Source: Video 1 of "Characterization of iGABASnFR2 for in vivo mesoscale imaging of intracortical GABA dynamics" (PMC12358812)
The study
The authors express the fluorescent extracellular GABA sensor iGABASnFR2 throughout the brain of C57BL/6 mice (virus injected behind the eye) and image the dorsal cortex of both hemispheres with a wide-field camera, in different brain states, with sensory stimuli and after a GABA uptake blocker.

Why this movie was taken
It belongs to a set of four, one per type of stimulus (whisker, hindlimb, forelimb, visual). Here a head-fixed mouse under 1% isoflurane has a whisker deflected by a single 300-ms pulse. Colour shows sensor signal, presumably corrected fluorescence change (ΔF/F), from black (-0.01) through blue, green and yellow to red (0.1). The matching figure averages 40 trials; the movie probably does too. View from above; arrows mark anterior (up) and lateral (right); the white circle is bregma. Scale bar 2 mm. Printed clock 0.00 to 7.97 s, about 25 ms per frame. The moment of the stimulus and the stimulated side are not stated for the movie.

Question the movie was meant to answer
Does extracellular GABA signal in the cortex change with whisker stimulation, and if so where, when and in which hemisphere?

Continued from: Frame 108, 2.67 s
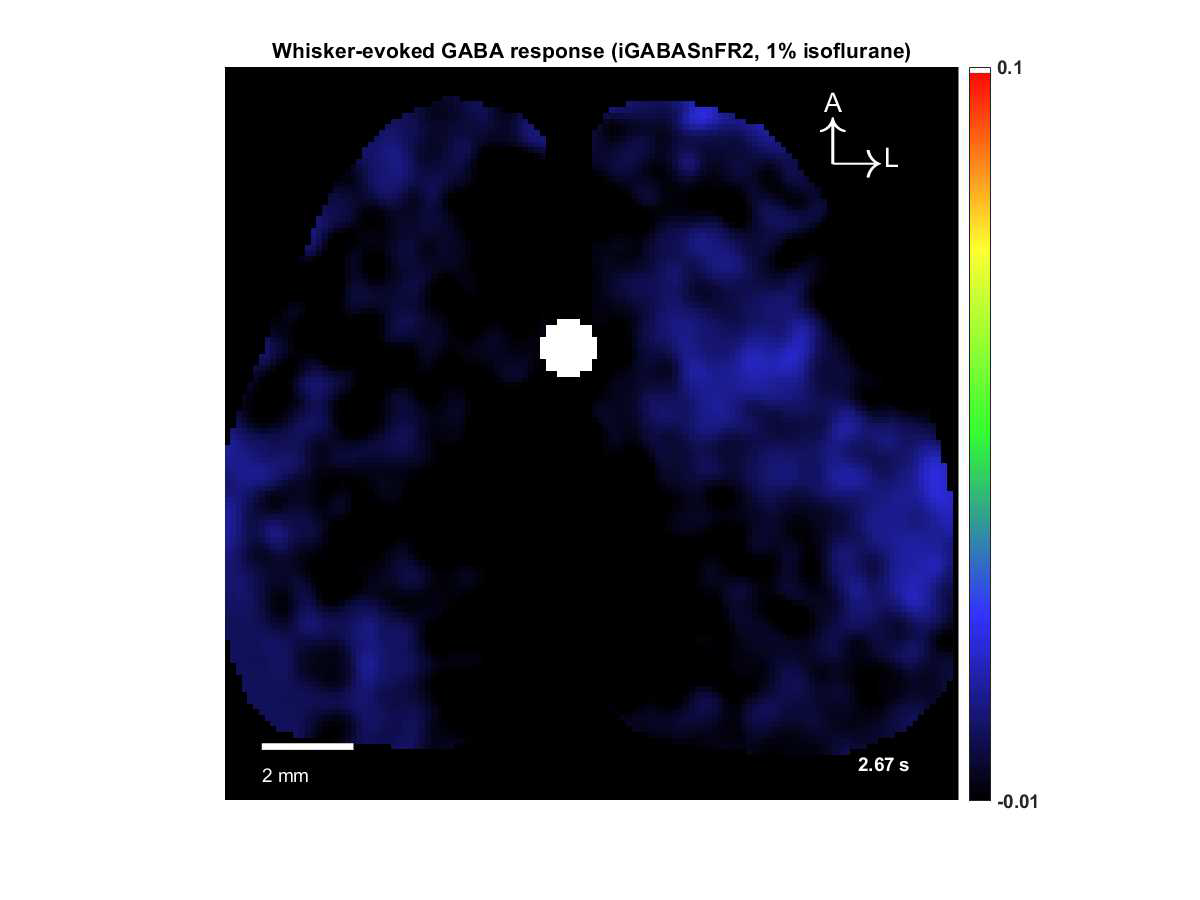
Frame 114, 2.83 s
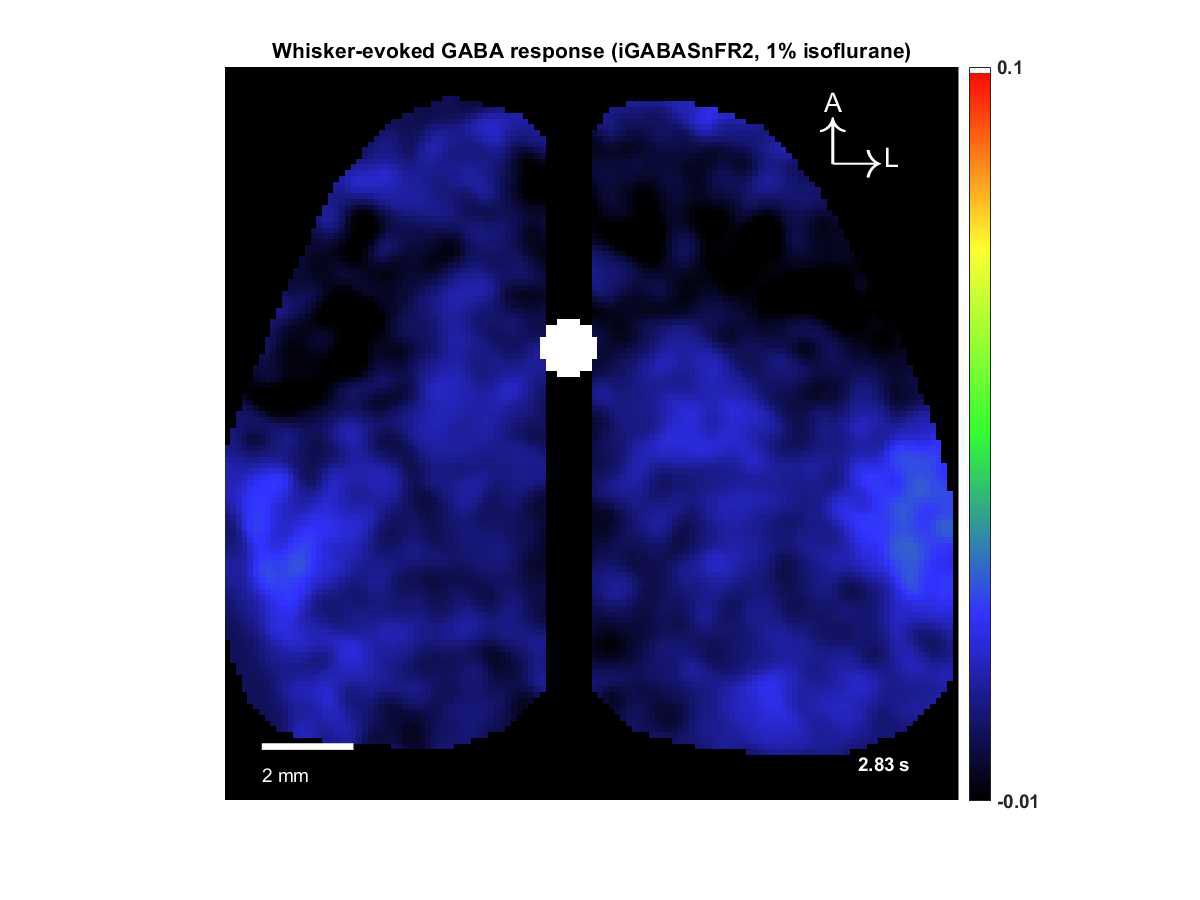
The cortex rebuilds its GABA signal, and two nearly mirror-image lateral foci now stand out. The right one strengthens in place from the surviving lateral remnant, clearly by 2.75 s, and reaches about 2.5% by 2.83 s. The left follows within roughly 0.05 s and climbs to about 2%. Posteromedial cortex also recovers from the scale floor, earlier on the left, while right anterior cortex falls and a left anterolateral patch stays low.

This opposite behaviour of front and back argues against one uniform optical artefact. Interneurons in both lateral regions may be releasing GABA together, coordinated by callosal or shared thalamic input, with the right slightly ahead. The foci lie well lateral to the limb areas mapped by the companion recordings, in the lateral barrel field or neighbouring secondary somatosensory and auditory cortex. With no stimulus marked and the right focus recurring where one peaked at 2.42 s, a site prone to spontaneous bouts is the likeliest source, though regional blood volume remains possible.

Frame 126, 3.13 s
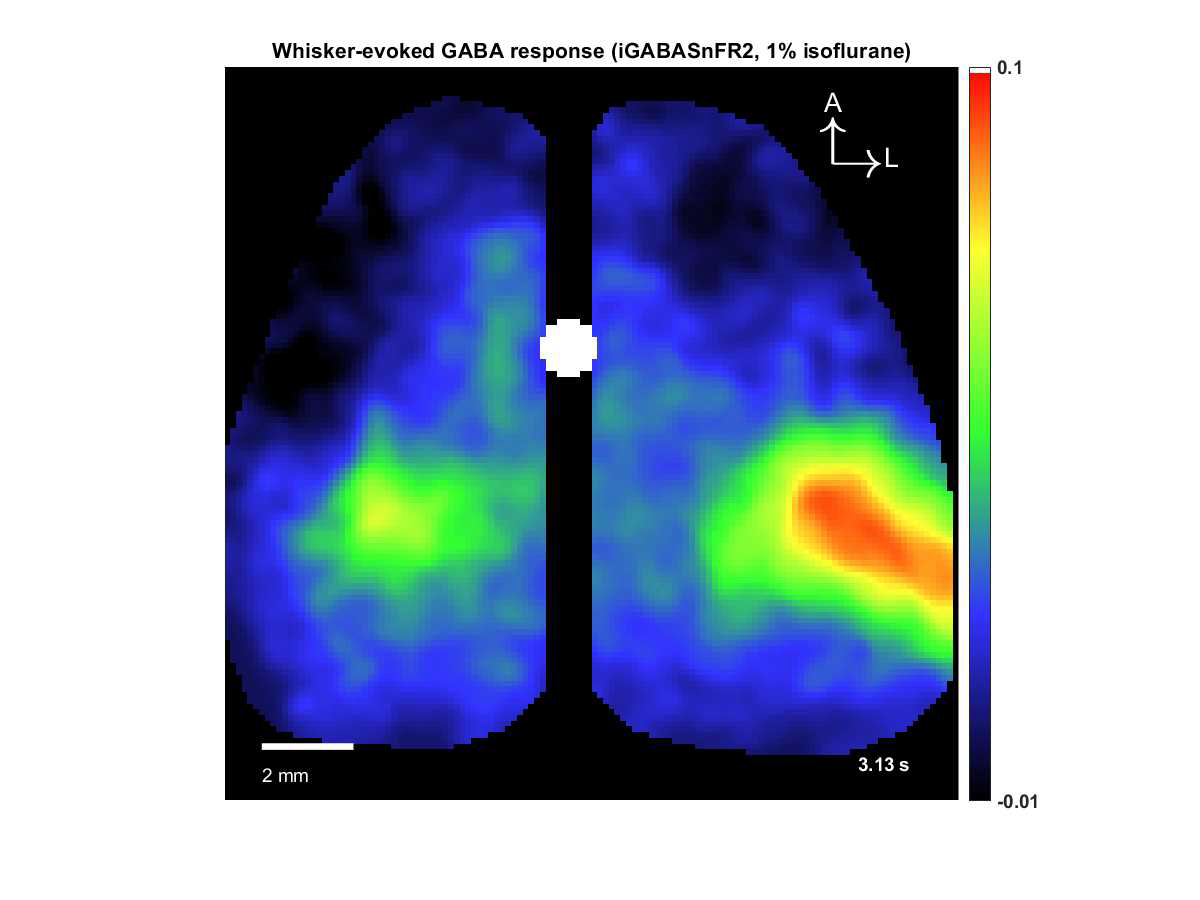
The whisker deflection now drives a rapid GABA release, strongest in the right hemisphere. The stimulus is marked at 2.98 s, when the cortex is near baseline.

Right lateral cortex leads, reaching about 3% at 3.02 s, 6% by 3.08 s and 9% by 3.13 s, with the maximum in the probable barrel field. A limb toward the lateral margin, probably secondary somatosensory cortex, rises with it within a frame; voltage imaging elsewhere puts that area only about 3 ms behind (PMC6972923). A left parietal focus shows from 3.05 s and reaches 6-7%, medial to the mirror site of the right maximum, which gains only about 1%. Medial cortex beside and ahead of bregma, probably motor, reaches about 3%.

Right dominance suggests left-whisker input: thalamic axons recruit right interneurons, and callosal and corticocortical fibres others, since GABA cannot diffuse that far. The order of relay is unresolved, because half-rise times across these areas differ by less than one frame and by less than the sensor's rise time of about 43 ms in culture (PMC12999171). In barrel cortex elsewhere, whisker air puffs also raised extracellular GABA (PMC12999171). Hindlimb and forelimb stimuli leave this right lateral cortex near baseline at 3.10 s, arguing against a general response to stimulator sound. Blood-volume responses typically take longer.

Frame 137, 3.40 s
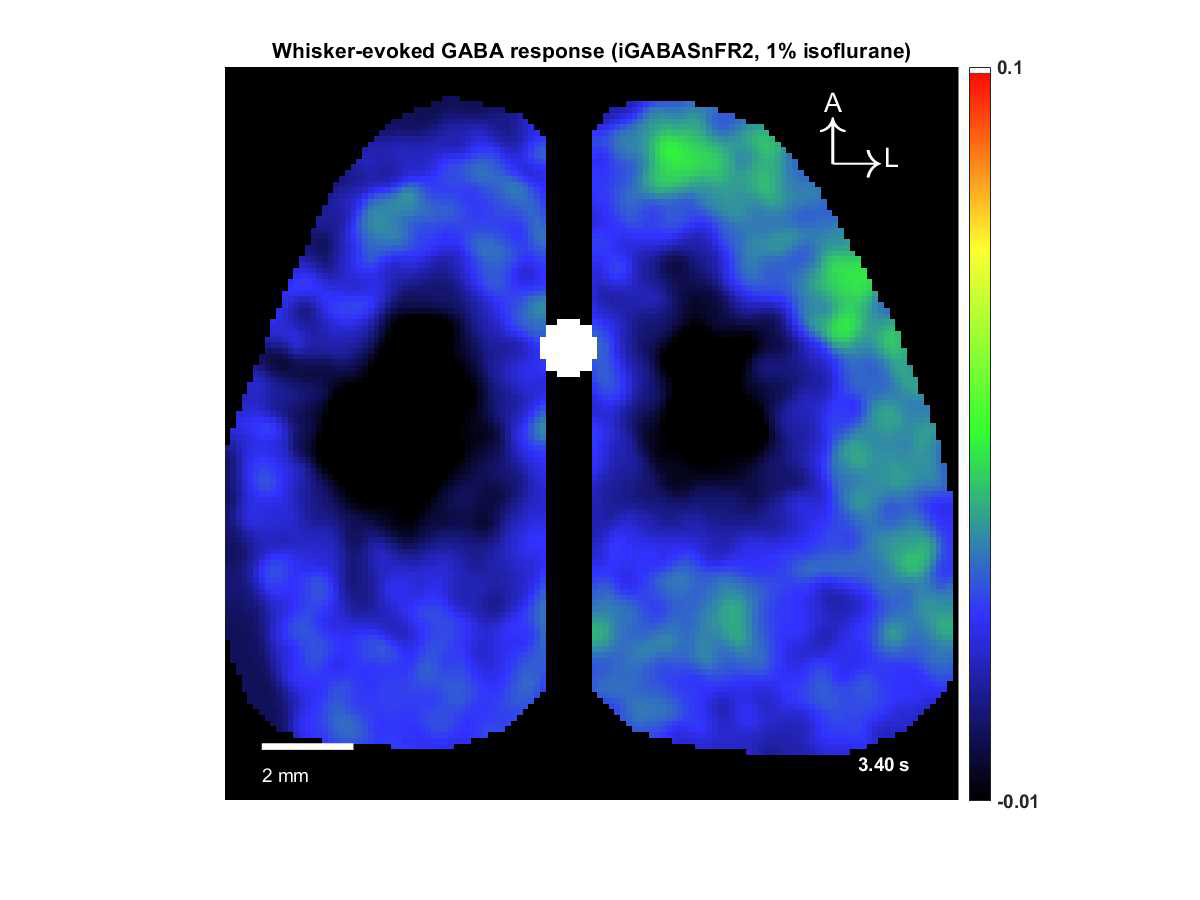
The right barrel field's GABA release peaks and clears while the whisker is probably still deflected. Signal passes the 10% ceiling at 3.15 s, covers its largest area at 3.17 s, about 0.2 s after the stimulus mark, and is falling by 3.23 s, before a 300-ms pulse from 2.98 s would end. Adapting follicle afferents and depressing thalamocortical synapses could reduce interneuron drive, letting GAT uptake and diffusion win. The left parietal focus peaks with it at about 7%, is down to about 2.5% by 3.30 s and reaches baseline near 3.35 s. The right response lasts longer, separating into barrel and more lateral maxima, then reaching roughly 2-4% by 3.40 s without a clear offset burst.

From about 3.30 s, cortex beside and behind bregma sinks on both sides, left first, to the scale floor, while right frontal and lateral cortex reaches about 4%. On the right this low zone falls almost wholly within the limb area that responds in the companion hindlimb and forelimb recordings; on the left it overlaps that area only partly. Interneurons there may have paused after the shared activation, lowering standing GABA; voltage imaging under light barbiturate likewise shows hyperpolarisation across cortex after a whisker response (PMC6086870). Early blood-volume absorption is unlikely at this speed and away from the strongest response.

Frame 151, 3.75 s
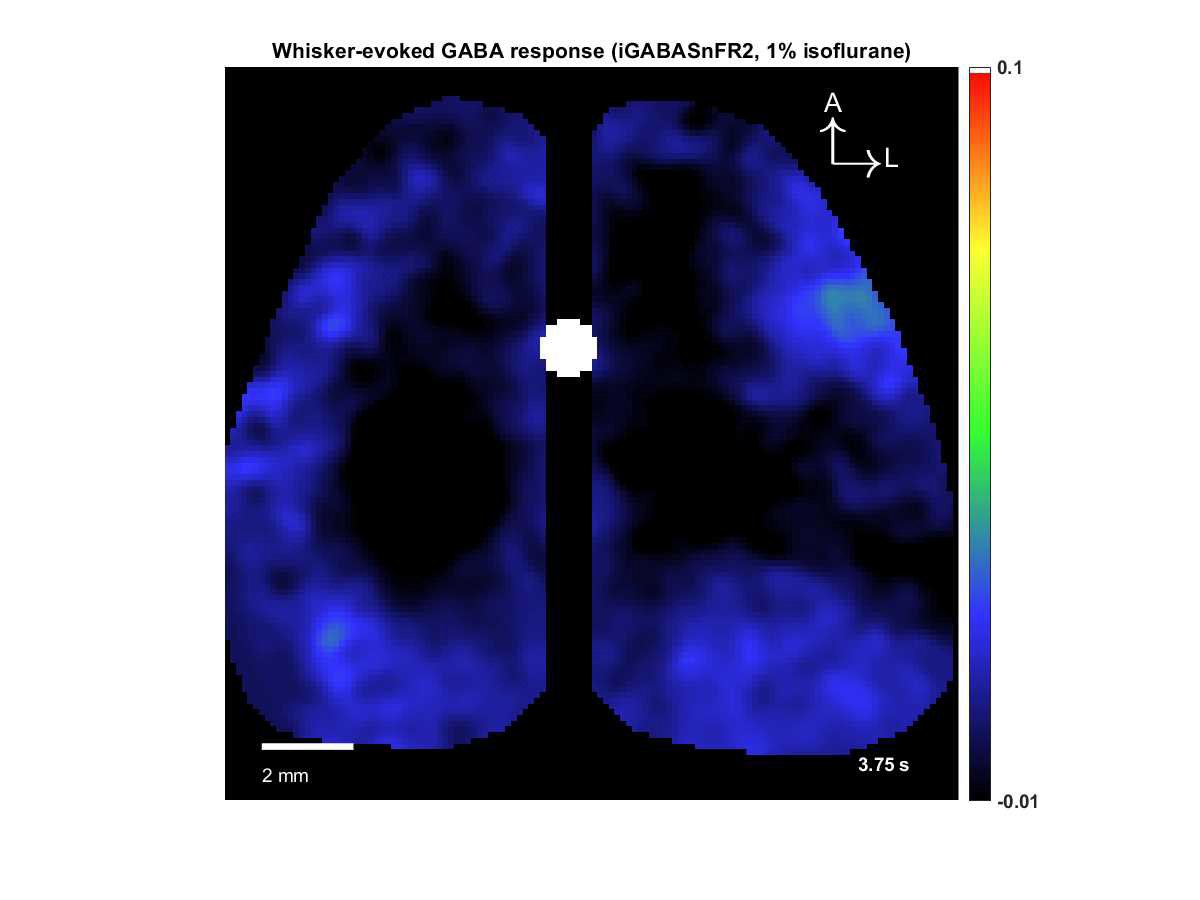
The cortex goes from evoked GABA release into a lasting deficit. Limb and parietal areas on both sides stay mostly at or below the scale floor, apart from a slight, patchy easing on the right near 3.63 s. By 3.75 s the right low zone has spread toward the posterolateral margin and holds about a third of the cortex that responded strongly. Interneurons may have fallen quiet after the shared activation, held back by synaptic depression or GABA-B receptors while GATs keep removing GABA. In the companion forelimb recording, whose scale reaches lower, limb cortex sinks to -4% at a similar lag and regains over 3% within about 0.13 s, too quickly for blood volume. A neural pause is therefore the better reading at this stage, although the hidden floor here leaves room for absorption.

Right anterolateral cortex holds GABA longest, at about 4-5% until 3.58 s, well after a 300-ms pulse should have ended. A left posterolateral focus, probably visual or association cortex, rises to about 4% by 3.58 s. Their separate positions suggest renewed local release rather than diffusion from the barrel field. Both fade mainly between 3.63 and 3.70 s within a bilateral drop resembling the pre-stimulus ones, so ongoing fluctuation probably contributes.

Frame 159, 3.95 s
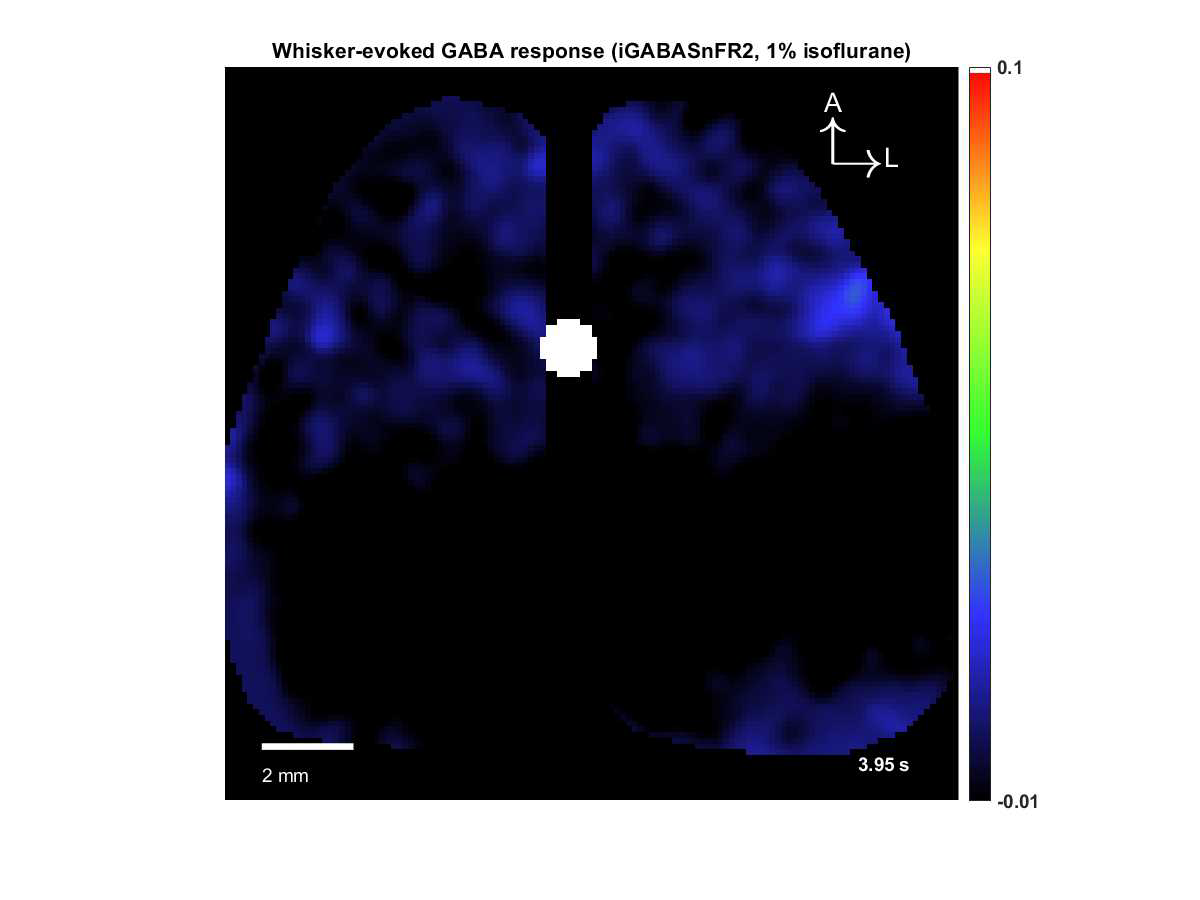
The posterior cortex loses its remaining GABA signal, including nearly all the cortex that answered the whisker, while right anterolateral cortex briefly renews its own. The parietal low zones enlarge from 3.83 s and join across the midline by about 3.88 s, taking in retrosplenial and most visual cortex, which had been near 1-1.5%. That is a fall of at least 2% in about 0.1 s. By 3.85 s about 90% of the strongly responding right cortex is at the floor, against about 40% of the rest of that hemisphere.

The right anterolateral focus climbs in place from about 3% to 3.5-4% by 3.83 s, then fades to about 2%. Fresh release by local interneurons, cleared by GATs and diffusion, fits better than leftover GABA from the barrel field, though this could be a spontaneous bout.

Cortex beside bregma meanwhile rises slightly off the floor on both sides, so front and back move oppositely, unlike a uniform artefact. A deficit that now matches the evoked territory, nearly 1 s after the stimulus, would suit the start of blood-volume absorption, but its final speed suggests an added bilateral fluctuation or a shared interneuron pause.

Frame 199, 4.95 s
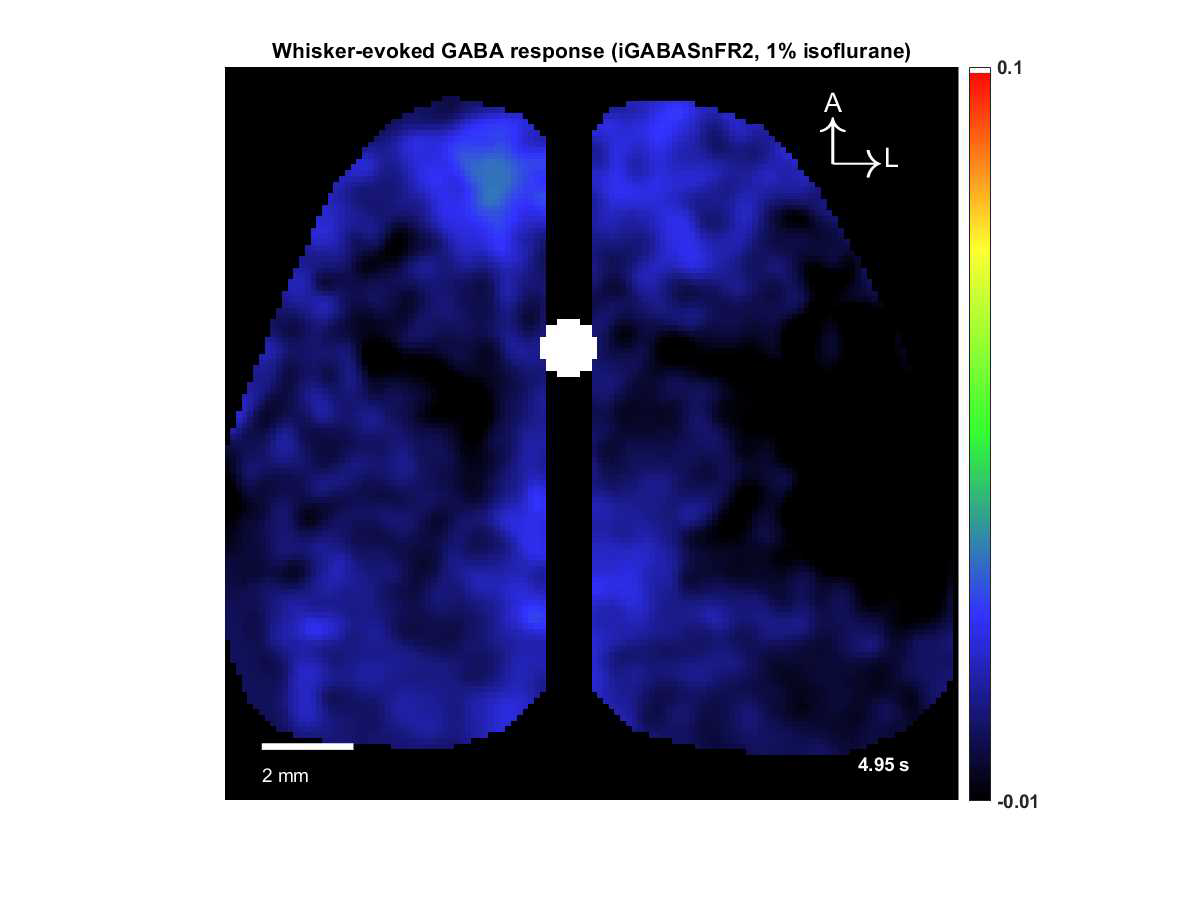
The cortex sinks into its most widespread GABA-signal deficit so far, its true depth hidden by the scale floor, then recovers nearly everywhere except around the whisker-responding territory. After a brief rise in frontal cortex and right cortex behind bregma at 4.13 s, most of both hemispheres reaches the floor by 4.28 s. By 4.63 s only medial frontal cortex and the left posterolateral margin stay above it. Frontal cortex recovers first, on both sides by 4.78 s; most other areas follow by 4.95 s, when a left frontal focus, probably secondary motor cortex, reaches about 3%.

Right lateral cortex remains at the floor, including about 70% of the area that responded strongly against about 16% of the rest of that hemisphere. About 2 s after the stimulus, this suits increased blood volume absorbing light: uncorrected green fluorescence elsewhere also fell about 2 s after whisker stimulation, and blood-flow correction removed the fall (PMC5759369). Depressed interneuron release with continued GAT uptake could contribute.

The cortex-wide part is probably linked to stimulation, since companion hindlimb and visual recordings reach a similar trough between about 3.9 and 4.7 s. A shared down state or a global vascular swing could produce it; the forelimb recording shows only a shallower dip.

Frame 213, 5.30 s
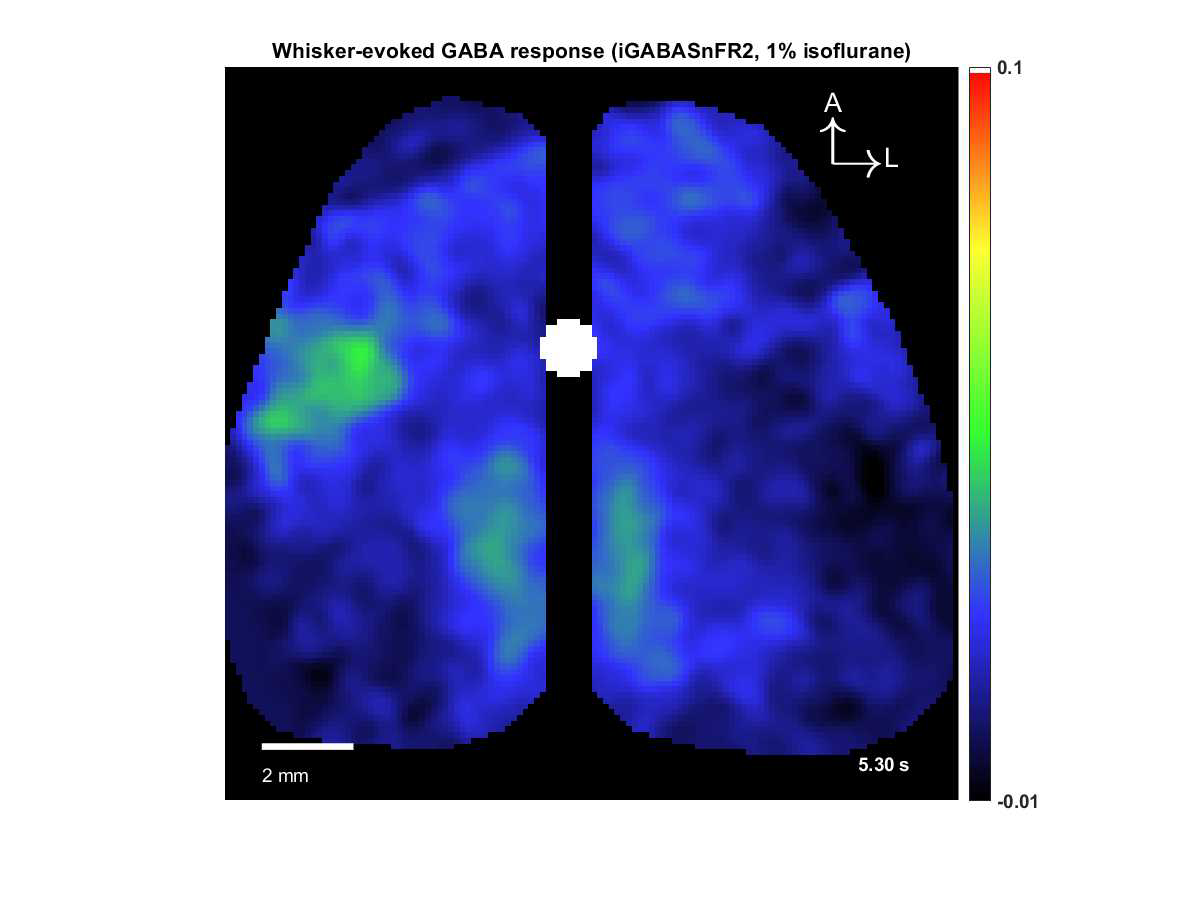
The cortex dips once more, then starts a new GABA rise led by left lateral and posteromedial cortex. The left frontal focus holds near 3% at 5.00 s and fades by 5.08 s, and most of both hemispheres is near or below baseline at 5.13 s. Retrosplenial cortex brightens on both sides of the midline from about 5.17 s, as a left lateral patch level with and just behind bregma begins to rise. By 5.30 s they reach about 3% and 4-5%.

The left focus lies just lateral to the mirror of the forelimb area mapped by the companion recording, in probable forelimb or face somatosensory cortex, well ahead of the barrel field. At more than 2 s after the deflection, renewed interneuron release after the preceding trough is likelier than a delayed whisker response. The companion hindlimb recording also climbs out of its trough at nearly this lag, which favours a rebound over a chance bout. Slow-wave activity under anaesthesia is known to recruit such linked regions along axonal projections (PMC5174115).

The right lateral low zone barely shrinks from 5.00 to 5.25 s, then leaves the floor within about 0.05-0.1 s as the new rise arrives, the barrel site reaching only about -0.5%. Its abrupt end suggests fresh release lifting it, although blood-volume absorption could still hold it below its neighbours.

